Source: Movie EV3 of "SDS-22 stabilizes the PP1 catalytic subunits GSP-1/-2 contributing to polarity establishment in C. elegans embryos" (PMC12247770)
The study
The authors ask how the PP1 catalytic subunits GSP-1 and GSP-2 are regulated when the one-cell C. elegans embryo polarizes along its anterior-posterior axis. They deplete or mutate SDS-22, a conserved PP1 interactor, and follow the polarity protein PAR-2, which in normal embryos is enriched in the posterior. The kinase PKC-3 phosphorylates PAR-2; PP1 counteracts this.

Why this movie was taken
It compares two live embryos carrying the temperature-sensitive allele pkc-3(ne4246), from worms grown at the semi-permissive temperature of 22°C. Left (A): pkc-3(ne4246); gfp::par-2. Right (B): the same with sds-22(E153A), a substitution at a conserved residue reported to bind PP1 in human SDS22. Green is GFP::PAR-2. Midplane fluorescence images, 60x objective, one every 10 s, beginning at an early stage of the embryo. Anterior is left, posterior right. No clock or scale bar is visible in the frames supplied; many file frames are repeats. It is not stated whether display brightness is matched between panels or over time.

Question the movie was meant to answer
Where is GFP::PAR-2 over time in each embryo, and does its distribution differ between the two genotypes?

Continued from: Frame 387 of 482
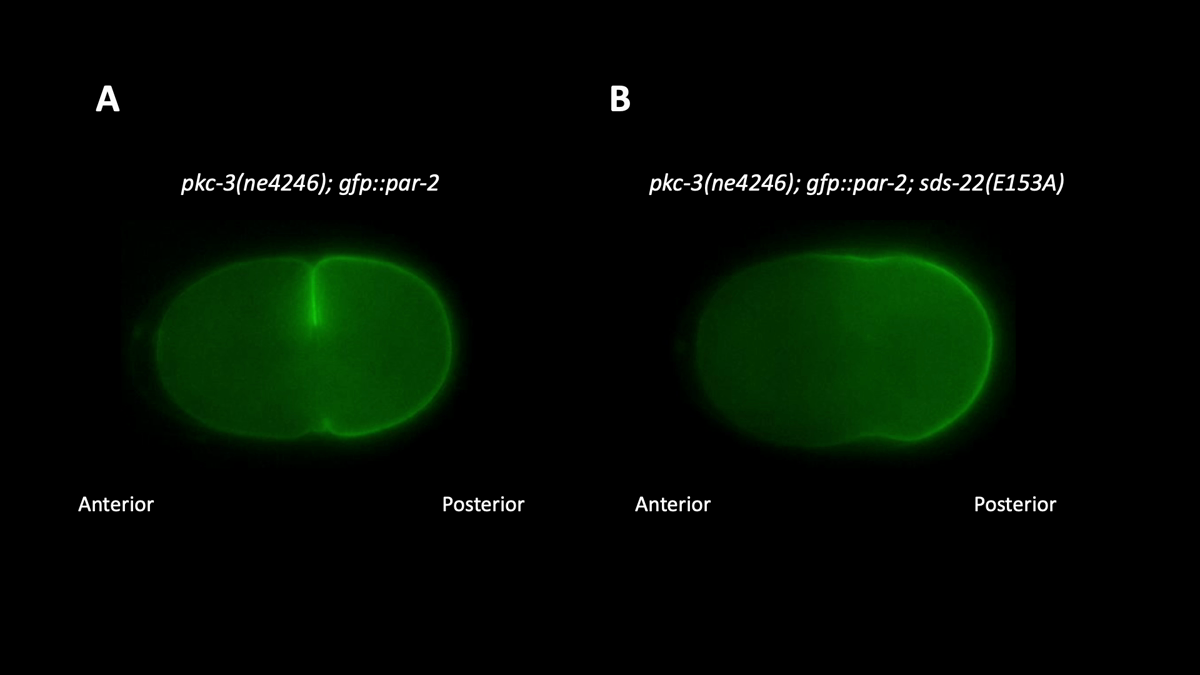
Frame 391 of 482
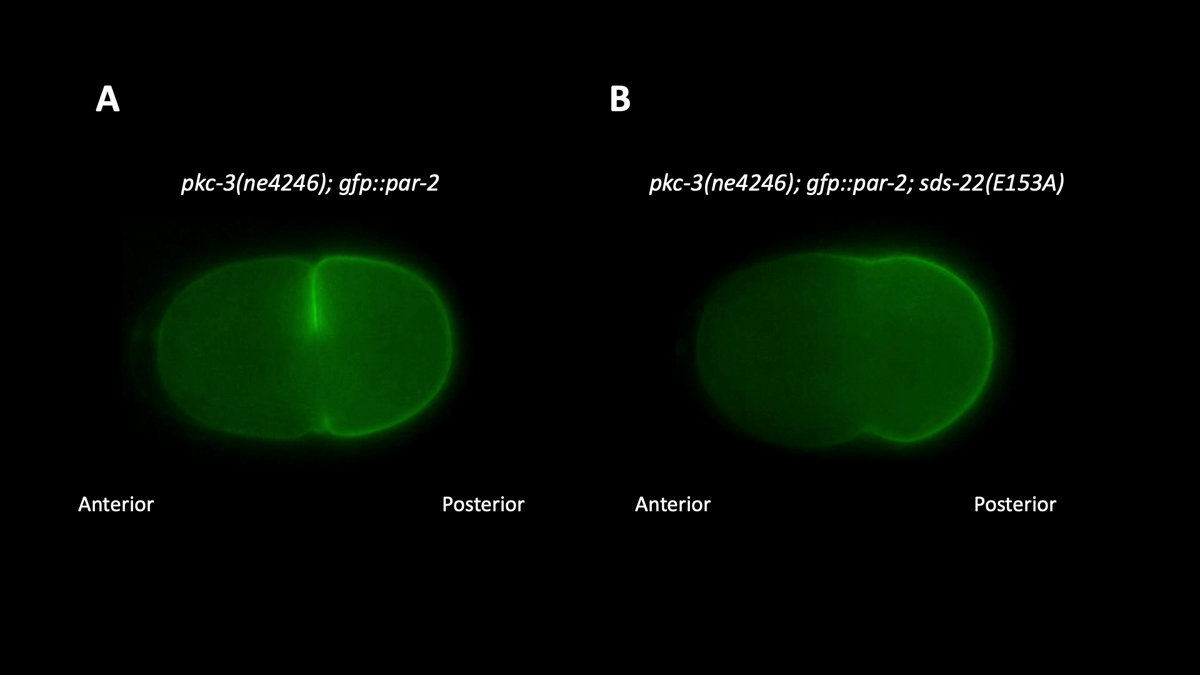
The sds-22(E153A) embryo's contractile ring is tightening unevenly. Over about ten seconds one flank sharpens into an angled notch, now more than twice as deep as the other, which remains a shallow dip. Both stay at about the same place along the axis, so the ring narrows without noticeably sliding along the cell. Ingression is thus becoming one-sided, as in the single mutant but at an earlier stage. In other zygotes, such unevenness arises when actomyosin is not uniform around the ring.

The PAR-2 cap does not visibly shift as the cortex bends. It stays bright behind the notches and fades around them, again reaching ahead of the furrow on the shallower flank, so contraction is not noticeably sweeping PAR-2 along the membrane over this short interval.

The single mutant's furrow advances only slightly while its opposite notch hardly changes, and PAR-2 still lines both future daughters, more weakly anteriorly.

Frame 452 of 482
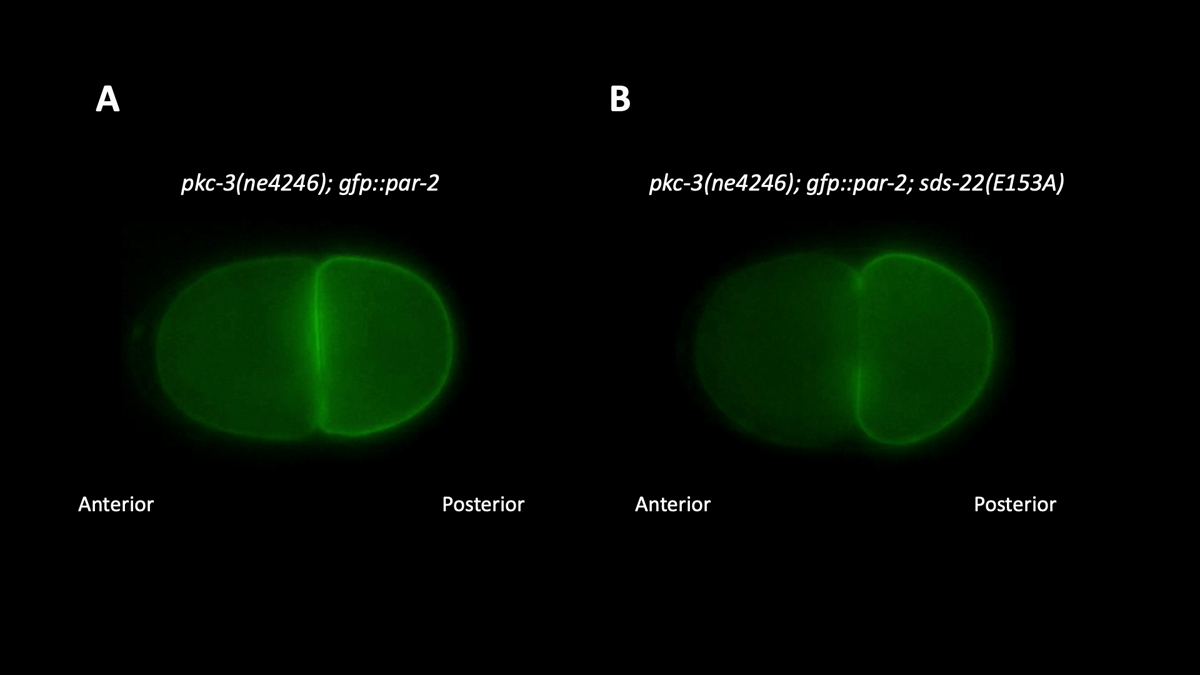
Both zygotes are partitioning into two daughters, AB and P1. The single mutant's dominant furrow crosses to the opposite notch about three and a half minutes after it first indented, making a continuous boundary in this plane, though abscission cannot be resolved. Both daughters carry cortical PAR-2, more weakly in the anterior one, so weak PKC-3 has allowed PAR-2 into both lineages.

The sds-22(E153A) embryo follows later. One flank deepens into a straight furrow while the other remains a short notch, and a faint line now bridges them, so ingression is strongly one-sided here too. The furrow drifts slightly anteriorly before settling at about 55% of embryo length, close to the single mutant's 54%. The two embryos thus divide at nearly the same place, so this pair gives no sign that the stronger PAR-2 asymmetry moves the division plane posteriorly.

PAR-2 outlines the double mutant's posterior daughter but barely the anterior one, showing that its polarity becomes unequal inheritance. P1's outer rim keeps dimming while the cytoplasm does not, so the drop that began with furrowing is not simply bleaching. Signal on the shared boundary cannot be assigned to either daughter, and its brightness may reflect two apposed membranes.

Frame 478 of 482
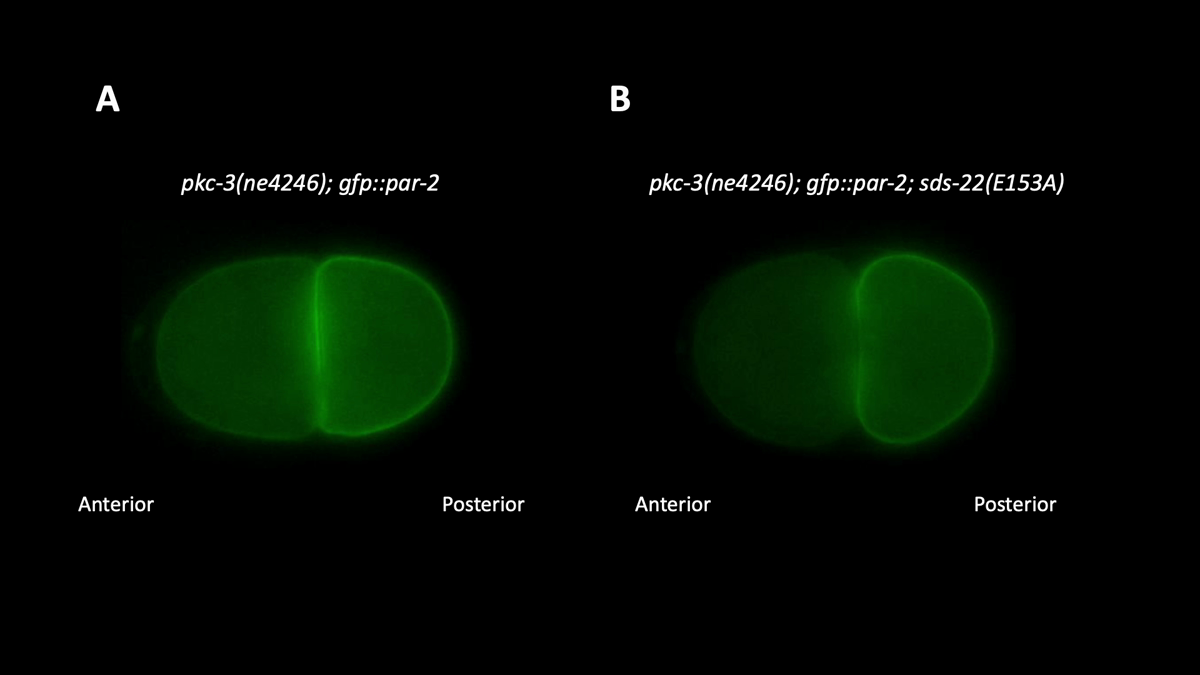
The sds-22(E153A) embryo is completing its partition into AB and P1. The flank that lagged as a short notch now continues inward as a PAR-2-lined boundary, and P1 rounds up at that corner. The boundary is brighter toward both flanks and faint between, so the second flank also contributes at the end. The faint stretch is probably the last part to close, where new membrane has little PAR-2 yet; slight tilt out of focus could also explain it. Abscission remains unresolved.

PAR-2 still outlines P1 and is barely traceable around AB's outer cortex, so the asymmetry built in the zygote survives division, consistent with residual PKC-3 keeping PAR-2 off the anterior membrane when SDS-22 is altered. The brighter boundary still cannot be assigned to one daughter.

The single mutant's recording has already ended and its last image is held, so its unchanged PAR-2 around both daughters is not evidence of stability.

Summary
PKC-3 phosphorylates PAR-2 and keeps it off the anterior membrane; PP1 reverses this. Here PKC-3 is presumably only partly active. Each image repeats for about 4.35 file frames, so at one image per 10 s the movie covers about 18 minutes, if none was dropped. The single mutant's recording ends at frame 430 and is then held.

Both zygotes pass through pseudocleavage (until about 90), bring their pronuclei together and centre them (110-215), and probably enter mitosis by 231, when the nuclear shadows fade. The double mutant runs about a minute late at these steps. The single mutant furrows from about 337, the sds-22(E153A) embryo from about 380. Both are essentially two-celled by the end, though abscission is unresolved.

In the single mutant, PAR-2 lines the whole cortex with equal poles until frame 110. It then gains a posterior bias, its anterior pole falling to about 55% of the posterior brightness by 231, and later outlines both daughters. In the double mutant, saturation hides the early pattern. From about frame 19 a posterior domain emerges; the anterior rim is half as bright as the posterior by 110 and a third by 231. P1 inherits most of the outer cortical PAR-2. E153A probably lowers PP1 activity toward PAR-2, letting residual PKC-3 exclude it anteriorly, but neither activity is measured.

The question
Yes, the distributions differ. PAR-2 encircles the single mutant, anterior pole included, whereas with sds-22(E153A) it concentrates posteriorly and nearly vanishes anteriorly. Frame 110 shows this best. Afterwards the gap narrows because the single mutant becomes partly asymmetric, but it persists through mitosis and into AB and P1. Because the contrast lies between anterior and posterior within each embryo, unmatched display brightness cannot easily create it.

The movie answers clearly for these two embryos, except at the saturated start, and only partly for the genotypes: there is one embryo of each, with no quantification and no wild-type control in this movie. In the study's companion movie, a wild-type embryo clears the anterior further still, so the double mutant's rescue looks strong but incomplete. It does not show that PP1 causes the difference.

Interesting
First, the single mutant becomes partly asymmetric during pronuclear meeting and centring (110-231), then stops. Its posterior rim brightens while the cytoplasm dims, so bleaching is not the cause. Residual PKC-3 may slowly clear PAR-2, or flow may carry it. Another pkc-3 embryo in a companion movie shows a weaker bias, so this probably varies. I am confident of the bias, unsure of the cause. Test with bleach-corrected cortical profiles, flow tracking and graded PKC-3 inhibition; analogue inhibition removes PAR-2 asymmetry in a dose-dependent way [PMC9391946].

Second, PAR-2 drops at the posterior pole around furrowing in both embryos while the cytoplasm stays nearly constant, and companion wild-type embryos do the same. Mitotic exit or flow toward the ring may strip it from the pole. I am confident of the drop, unsure of the cause; focus may contribute. Test by imaging a membrane marker alongside PAR-2.

Third, both embryos divide at about 54-55% of their length despite different PAR-2 patterns; a companion wild-type embryo divides at about 56%. Spindle positioning may need little PAR-2 asymmetry. Confidence is low with one embryo each. Test in many embryos with labelled tubulin and GPR-1/2.

Fourth, the pseudocleavage furrow moves anteriorly in both embryos, even though the single mutant's PAR-2 stays circumferential. Symmetry breaking in actomyosin may thus be separable from PAR-2 exclusion. I am moderately sure. Test by imaging NMY-2 and PAR-6 alongside PAR-2.

